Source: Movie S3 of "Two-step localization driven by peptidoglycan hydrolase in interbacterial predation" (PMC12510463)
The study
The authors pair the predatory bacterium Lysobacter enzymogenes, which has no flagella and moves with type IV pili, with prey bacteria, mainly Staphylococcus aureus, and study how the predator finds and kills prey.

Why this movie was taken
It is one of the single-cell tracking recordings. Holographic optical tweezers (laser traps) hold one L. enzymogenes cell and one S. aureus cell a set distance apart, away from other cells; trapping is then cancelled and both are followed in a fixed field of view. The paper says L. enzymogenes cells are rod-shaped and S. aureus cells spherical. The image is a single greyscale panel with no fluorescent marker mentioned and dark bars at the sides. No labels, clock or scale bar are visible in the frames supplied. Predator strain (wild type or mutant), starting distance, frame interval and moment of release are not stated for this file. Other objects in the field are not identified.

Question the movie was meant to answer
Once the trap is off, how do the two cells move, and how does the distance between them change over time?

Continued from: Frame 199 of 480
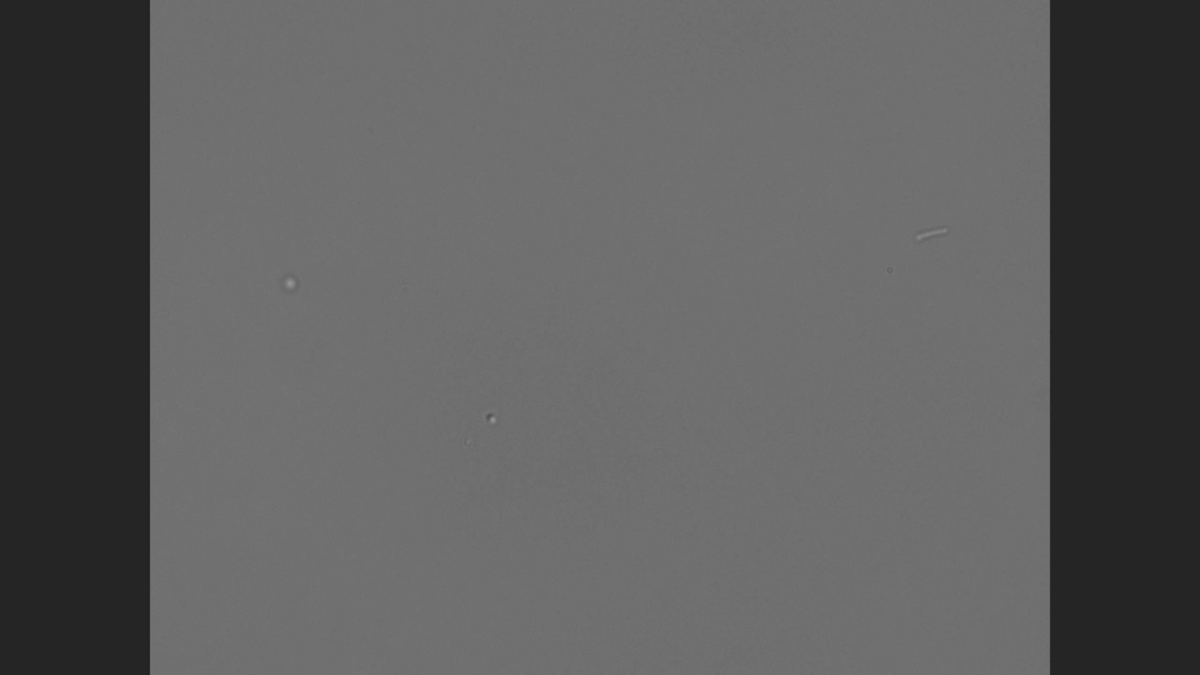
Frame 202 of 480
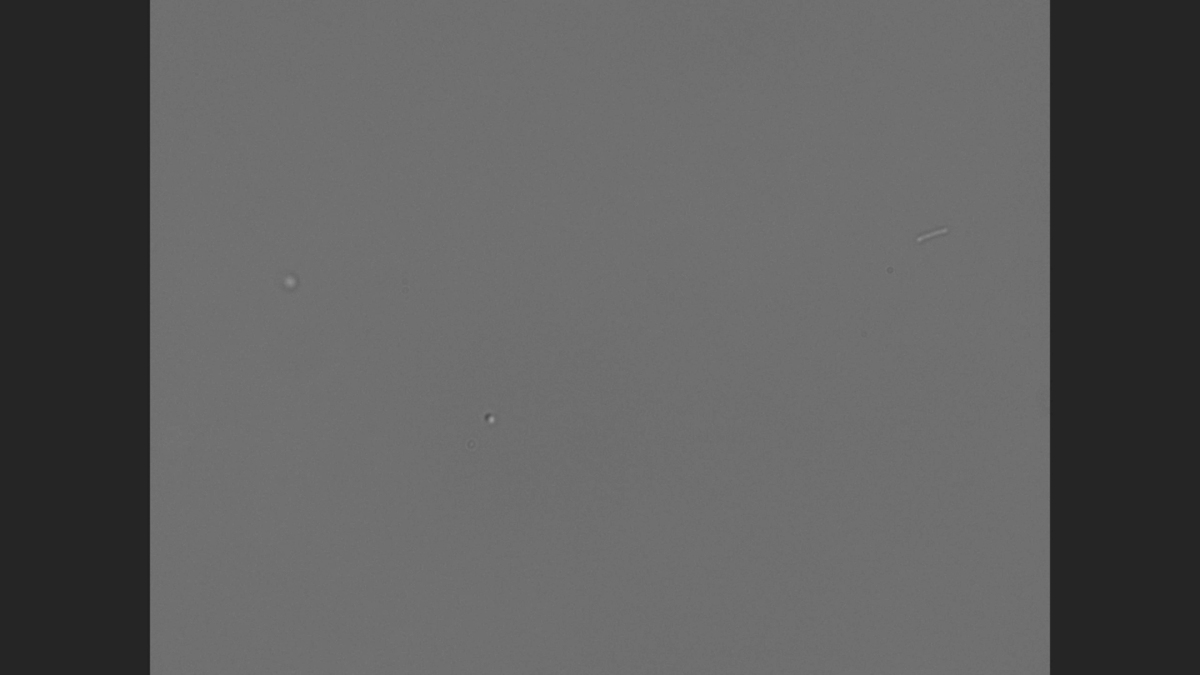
The pair is still drifting by thermal motion, with no sign that *Lysobacter* is drawing in its prey. Little changes until frame 202, when the fainter cell, the probable *S. aureus*, shifts by a fraction of a cell width, mostly around its partner rather than toward it. The line between them turns by several degrees while their gap shortens by only a few percent, within the uncertainty of locating so faint a cell.

That cell regains a small, closed outline as a faint ring, so it has not disintegrated. Passing through focus still explains its fading best, but an emptied wall could look just as pale, so lysis is not yet excluded.

The partner keeps its dark and bright halves in nearly the same orientation, leaving its identity open. The distant rod turns slightly and the free doublet dims while shifting a little, as expected for independent Brownian motion.

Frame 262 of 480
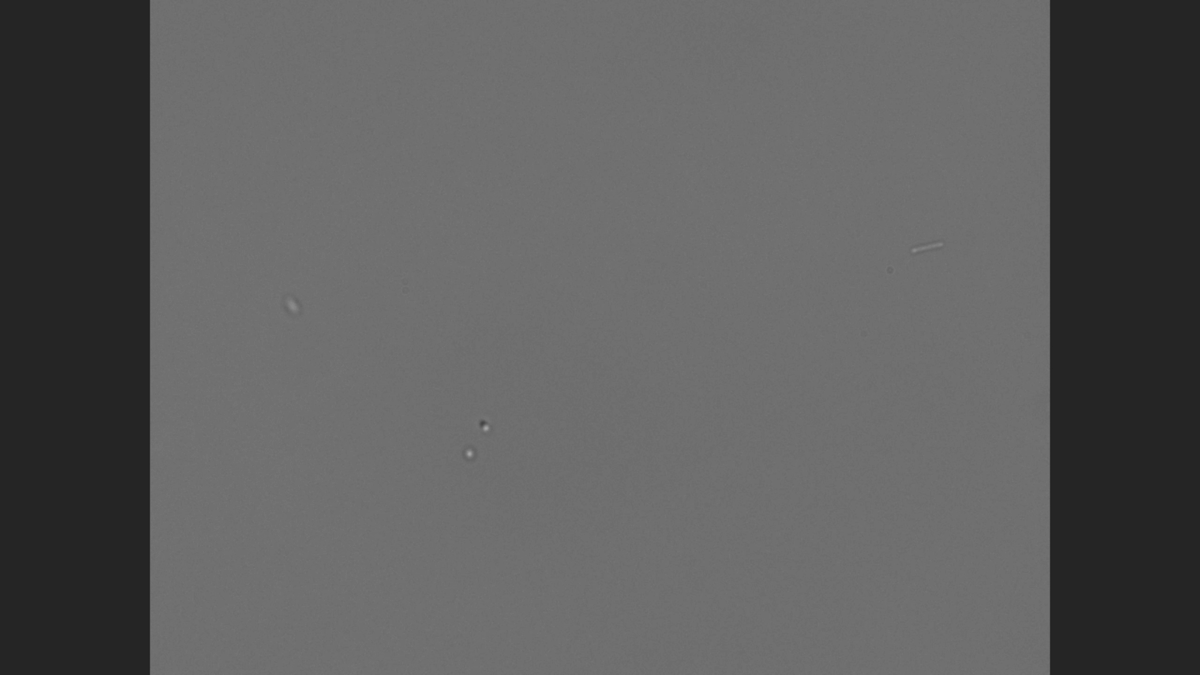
The prey is probably intact, and the released pair is still wandering rather than closing. The fainter cell, the probable *S. aureus*, shows as a ring until about frame 214, almost vanishes at 217, and returns by 223 as a compact, bright-centred body that stays that way. By the test I set at frame 199, this makes lysis an unlikely cause of its fading and vertical movement through focus the better one.

The gap widens by nearly a fifth, with its peak near frame 244, then falls back to its starting size by 262. During the fall, which takes several time steps after frame 250, both cells move toward each other, the prey more than its partner, so *Lysobacter* is not simply advancing on a stationary target. A brief pilus tether could do this, but so could diffusion, and a return to the starting gap favours neither.

The pair, the doublet and the distant rod all end displaced in broadly the same direction, so weak flow or stage drift probably contributes. The two-toned partner becomes a small, even spot around frames 223–232, then regains its halves, as expected if a rod or coccus doublet tips upright and tilts again. They have not touched.

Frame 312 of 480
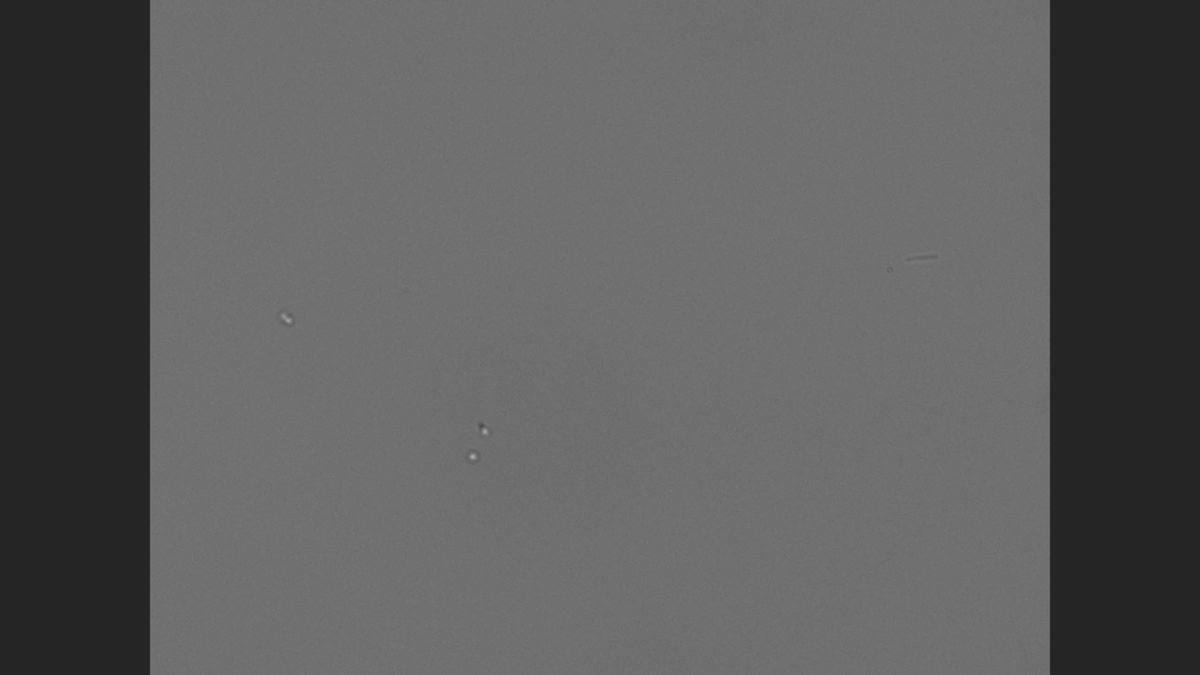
The pair reaches a closer spacing without a steady approach, so diffusion still explains it better than *Lysobacter* reeling in prey. The gap widens by about an eighth up to frame 279, drops by roughly a fifth by frame 287, holds until frame 304, then begins to reopen, ending only slightly shorter than at frame 262. In the fast drop, the rounder cell, the probable *S. aureus*, does most of the moving. A retracting pilus could pull a light prey cell that way, but the line between the cells also swings sideways and then partly back, and nothing holds them together.

The two-toned partner lengthens around frames 287–295, as a tilted rod lying flatter would, which modestly favours *Lysobacter*, though a coccus doublet could do the same. The free doublet resolves into two joined lobes, probably a coccus pair. It and the distant rod shift similarly while the pair moves much less, so flow, if present, is uneven. The prey stays compact and untouched.

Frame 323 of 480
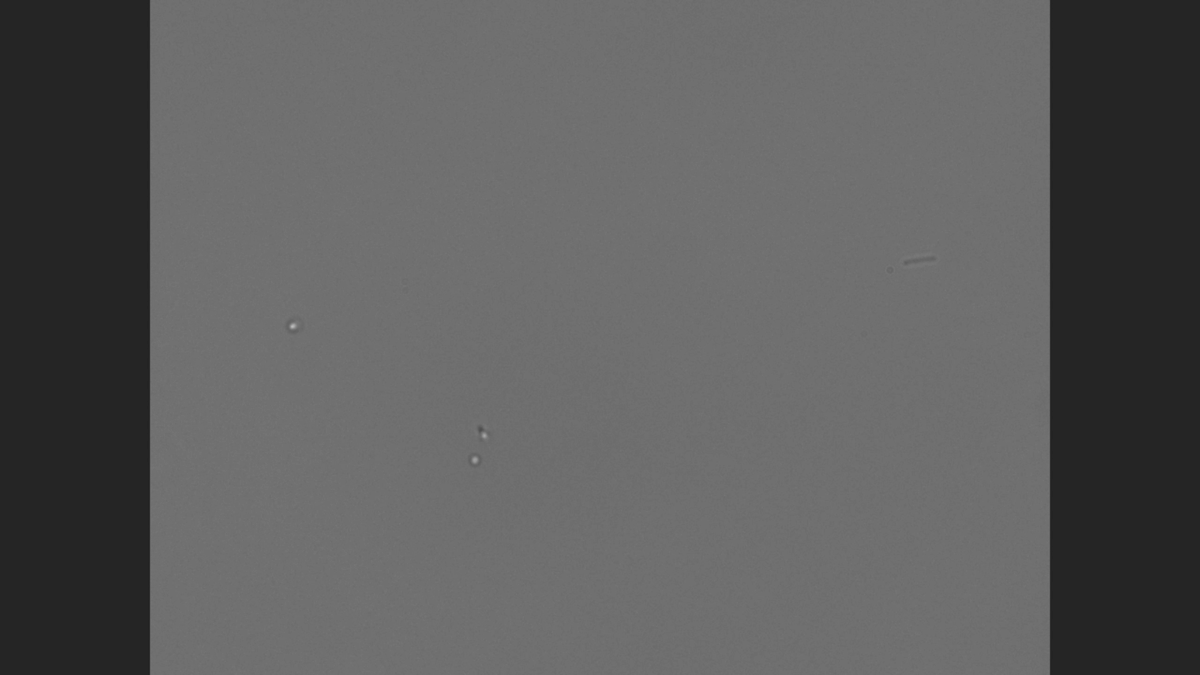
The pair is still diffusing, and *Lysobacter* makes no lasting gain: the reopening that seemed to begin at frame 312 does not continue. The gap dips by roughly a tenth around frames 316–317, recovers by frame 319 and ends only a few percent shorter, which is close to the measurement error. Both partners also shift slightly in the same direction, and the line between them turns by a few degrees. If a pilus were holding the prey and retracting, the brief shortening should have persisted or deepened, although a tether that slipped is still possible.

The free coccus pair moves farther than either partner and becomes a single round spot by about frame 316, probably tipping end-on, while the distant rod barely moves but rocks a little. Cells with no predation partner are thus moving at least as much as the released pair. The two-toned partner keeps its halves, and the probable *S. aureus* stays compact, with no contact or sign of lysis.

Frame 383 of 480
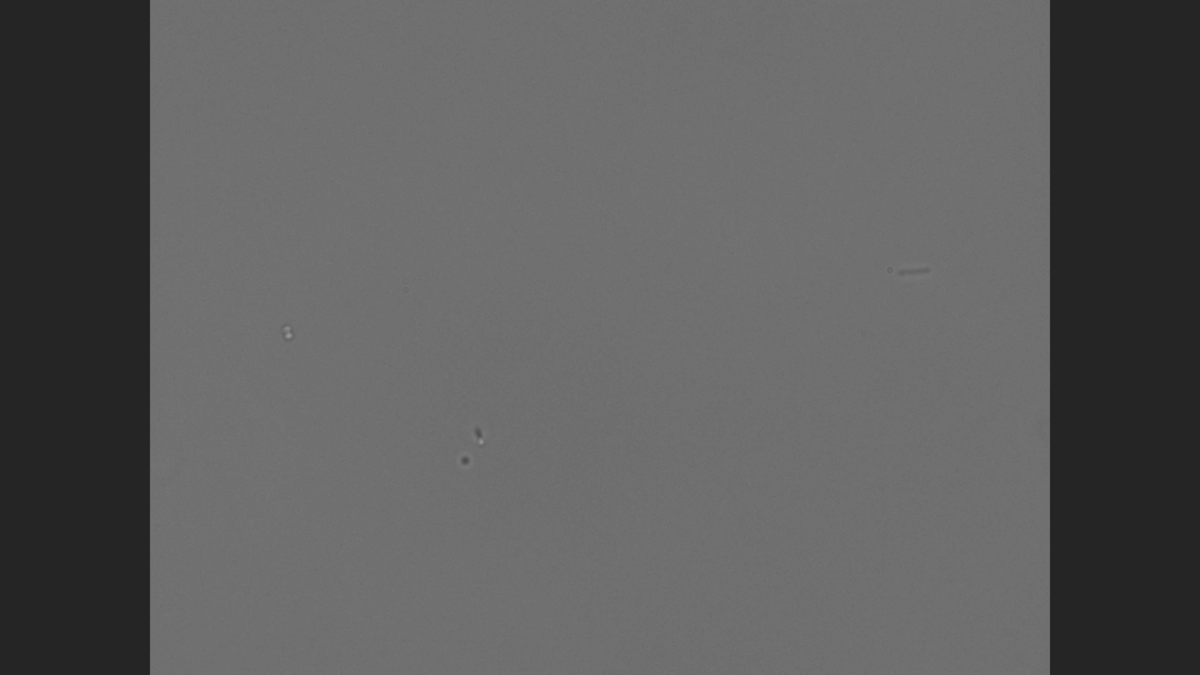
The pair still fluctuates at random, and *Lysobacter* again fails to keep its closest approach. The gap shortens by roughly a fifth by frames 331–334, the closest spacing so far, reopens by 343, widens to about a third above its starting value around 358–373, then returns close to that value by 383. The rounder cell, the probable *S. aureus*, makes most of these excursions while its partner barely shifts, so this is not a predator advancing. A pilus tether pulling in prey and then slipping could explain the dip, but free diffusion of the smaller cell needs no tether.

The prey goes from bright-centred to a barely visible ring around frames 361–364, then returns dark and compact. This reverses its earlier change, as expected from crossing focus vertically rather than lysing.

The two-toned partner ends as a longer dark body with one bright tip, about three times as long as wide, unlike the free coccus pair's two similar lobes, which modestly favours a tilted *Lysobacter* rod. That pair and the distant rod shift slightly in a similar direction, so weak flow may contribute. The partners show no contact.

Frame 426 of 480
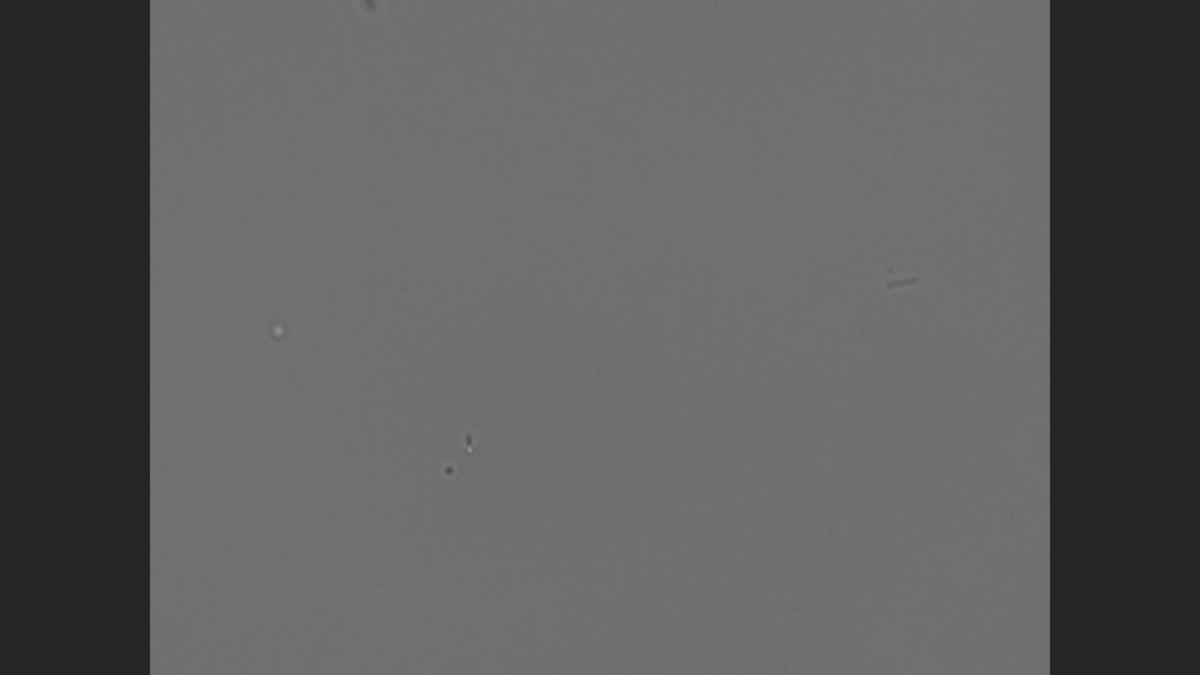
The pair drifts apart and only partly recovers, so *Lysobacter* still shows no sustained approach. The gap widens by roughly two-fifths up to frame 405 as the probable *S. aureus* moves away faster than its partner, then shrinks, ending about a fifth wider than at frame 383. During the shrinking phase the partner moves slightly toward the prey, which could look like pursuit. However, its displacement over the whole interval nearly matches that of the distant rod, so weak flow or stage drift explains it better than retracting pili. The free coccus pair moves in a partly different direction, so thermal motion still adds to any drift.

The partner keeps one longer dark body with a bright tip throughout, which strengthens the tilted-rod reading of *Lysobacter*. Its bright end faces roughly toward the prey, but its axis stays off the line joining the cells, giving no clear sign of a taut tether. The prey remains dark, compact and untouched, with no evidence of lysis.

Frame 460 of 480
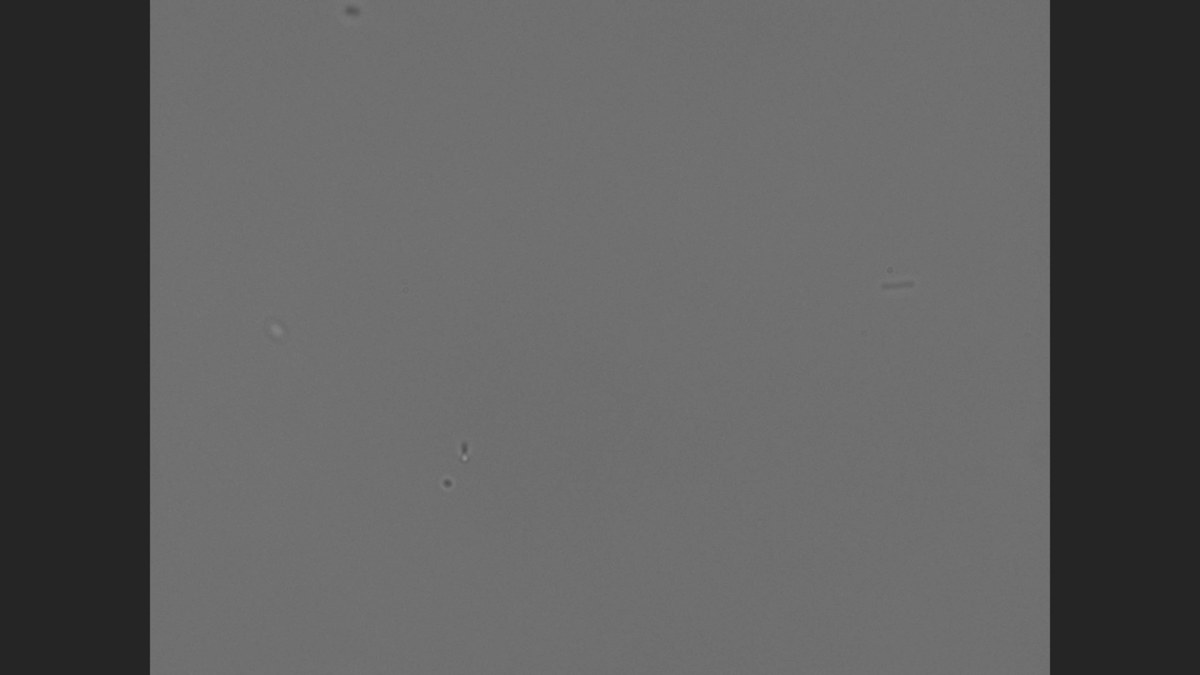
Thermal motion still accounts for the pair best, and *Lysobacter* gains nothing on its prey. The gap widens by nearly a fifth at frame 436 as the probable *S. aureus* moves away, recovers by 443, then reopens partly and ends slightly wider than it began. Near the end the line between them turns by roughly 10 degrees, so the prey slips partly around its partner instead of being drawn in.

Both partners shift in a similar direction, so *Lysobacter* appears to follow, but the prey recedes farther. Weak local flow could carry both, as could drag coupling between neighbours in liquid. The distant rod shifts less, the coccus pair hardly moves and another free cell drifts farther, so stage drift alone does not fit.

The tilted rod keeps its bright end but swings it away from the prey's bearing before returning, which gives no support to a taut pilus tether. The prey stays compact and untouched, without signs of lysis.

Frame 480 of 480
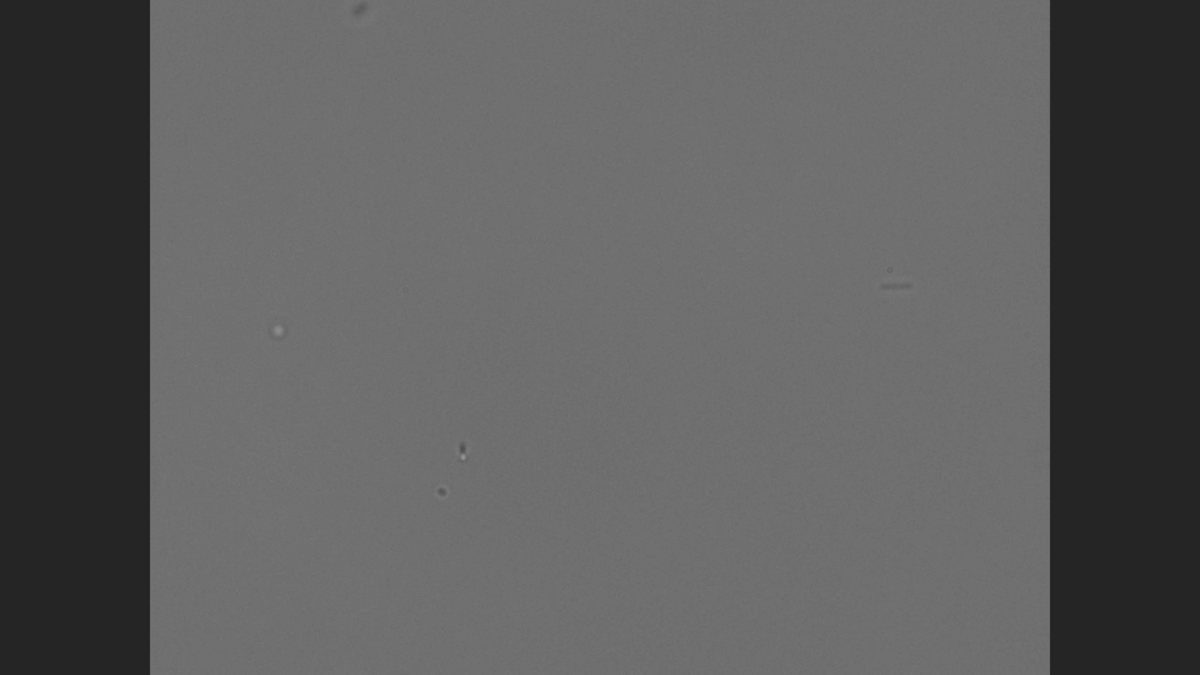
The recording ends with predator and prey farther apart than at frame 460, so *Lysobacter* never achieves a sustained approach or contact in the frames I have followed. The gap widens by about a quarter, first by frames 463–466 and again by 473, then holds. The probable *S. aureus* recedes almost directly along the line between the cells while its partner stays nearly still, the reverse of what a retracting pilus tether would do. The distant rod barely moves, so thermal motion, perhaps with weak local flow, explains this better than stage drift.

The prey fades to a faint ring around frames 463–466 and 472–477 and returns dark and compact, again fitting vertical motion rather than lysis. The partner keeps its dark body and bright tip, supporting a tilted rod.

Taken together, the track looks like two untethered cells that are carried along by a slow shared drift and diffuse relative to each other. A mutant lacking working pili would behave this way, but so might a wild-type predator with no surface to grip, and this movie cannot distinguish them.

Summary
*Lysobacter enzymogenes* has no flagella and is known to move by twitching, extending type IV pili, gripping something and retracting them (PMC7277350); *S. aureus* moves only passively. Neither cell moves through frame 46; the probable prey shifts at 49 and its partner by 52–55, so release falls at about frame 49. From then on the pair wanders. The gap shortens briefly just after release, reaches its minimum, about 30% below the starting value, near frame 332, reopens by 343, and ends at frame 480 nearly half again as wide as at frame 1.

Both partners, the free doublet and the distant rod all end displaced in broadly the same direction. Slow flow or stage drift therefore explains much of their travel. *Lysobacter* does advance toward its prey by about twice the starting gap in total, but the rod and doublet, which have no prey partner, move a similar distance along the same line, and the prey recedes at least as fast. Relative to each other, the two cells spread as diffusion predicts over short times and show no persistent closing. The probable prey repeatedly fades, notably around frames 196–217 and 361–370, but returns compact, so passages through focus fit better than lysis. The partner's longer, asymmetric body, first seen around 286–292 and lasting from 343, supports, without proving, a tilted *Lysobacter* rod.

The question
After release, both cells are carried along and jostled, and their distance fluctuates instead of shrinking steadily. The gap is almost unchanged at frames 151 and 199, slightly shorter at 323 and clearly widest of these at 480. The prey makes most of the relative excursions; I saw no sustained approach or contact. The companion recording, Movie S2, shows the alternative: from the same starting gap, a two-toned rod and a round cell also drift together, but they draw close and overlap in projection from about frame 391. That pair has no more visible surface to grip than this one, which makes "nothing to grip" a weaker excuse here, and a predator with defective pili or sensing a more likely reading. One pair of each kind cannot establish it, and the strains are not stated. Height changes also hide the true separation, the identities are tentative, and timing and release are inferred.

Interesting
1. The distant rod travels largely sideways to its long axis (frames 1, 151 and 480). Twitching rods often move lengthwise, so it is probably being carried passively; I am fairly confident. Tracking inert beads and a pilus mutant alongside it would test this and supply a drift correction.

2. The probable *Lysobacter* stays foreshortened, with dark and bright ends, long after release, while the distant rod lies flat. It may be shorter, freer to tumble, or held differently near the glass. The elongated partner in Movie S2 shows similar dark and bright ends, which favours *Lysobacter*, but a coccus doublet remains possible. Labelling the species differently and reconstructing their heights would resolve this.

3. The prey remains compact although a probable predator stays within several cell lengths throughout. Diffusible killing may be too slow or dilute at this distance, or killing may require contact. Confidence is low because the duration is unknown and a compact cell may be dead. A viability dye, longer recordings and trap-enforced contact versus separation would test it.

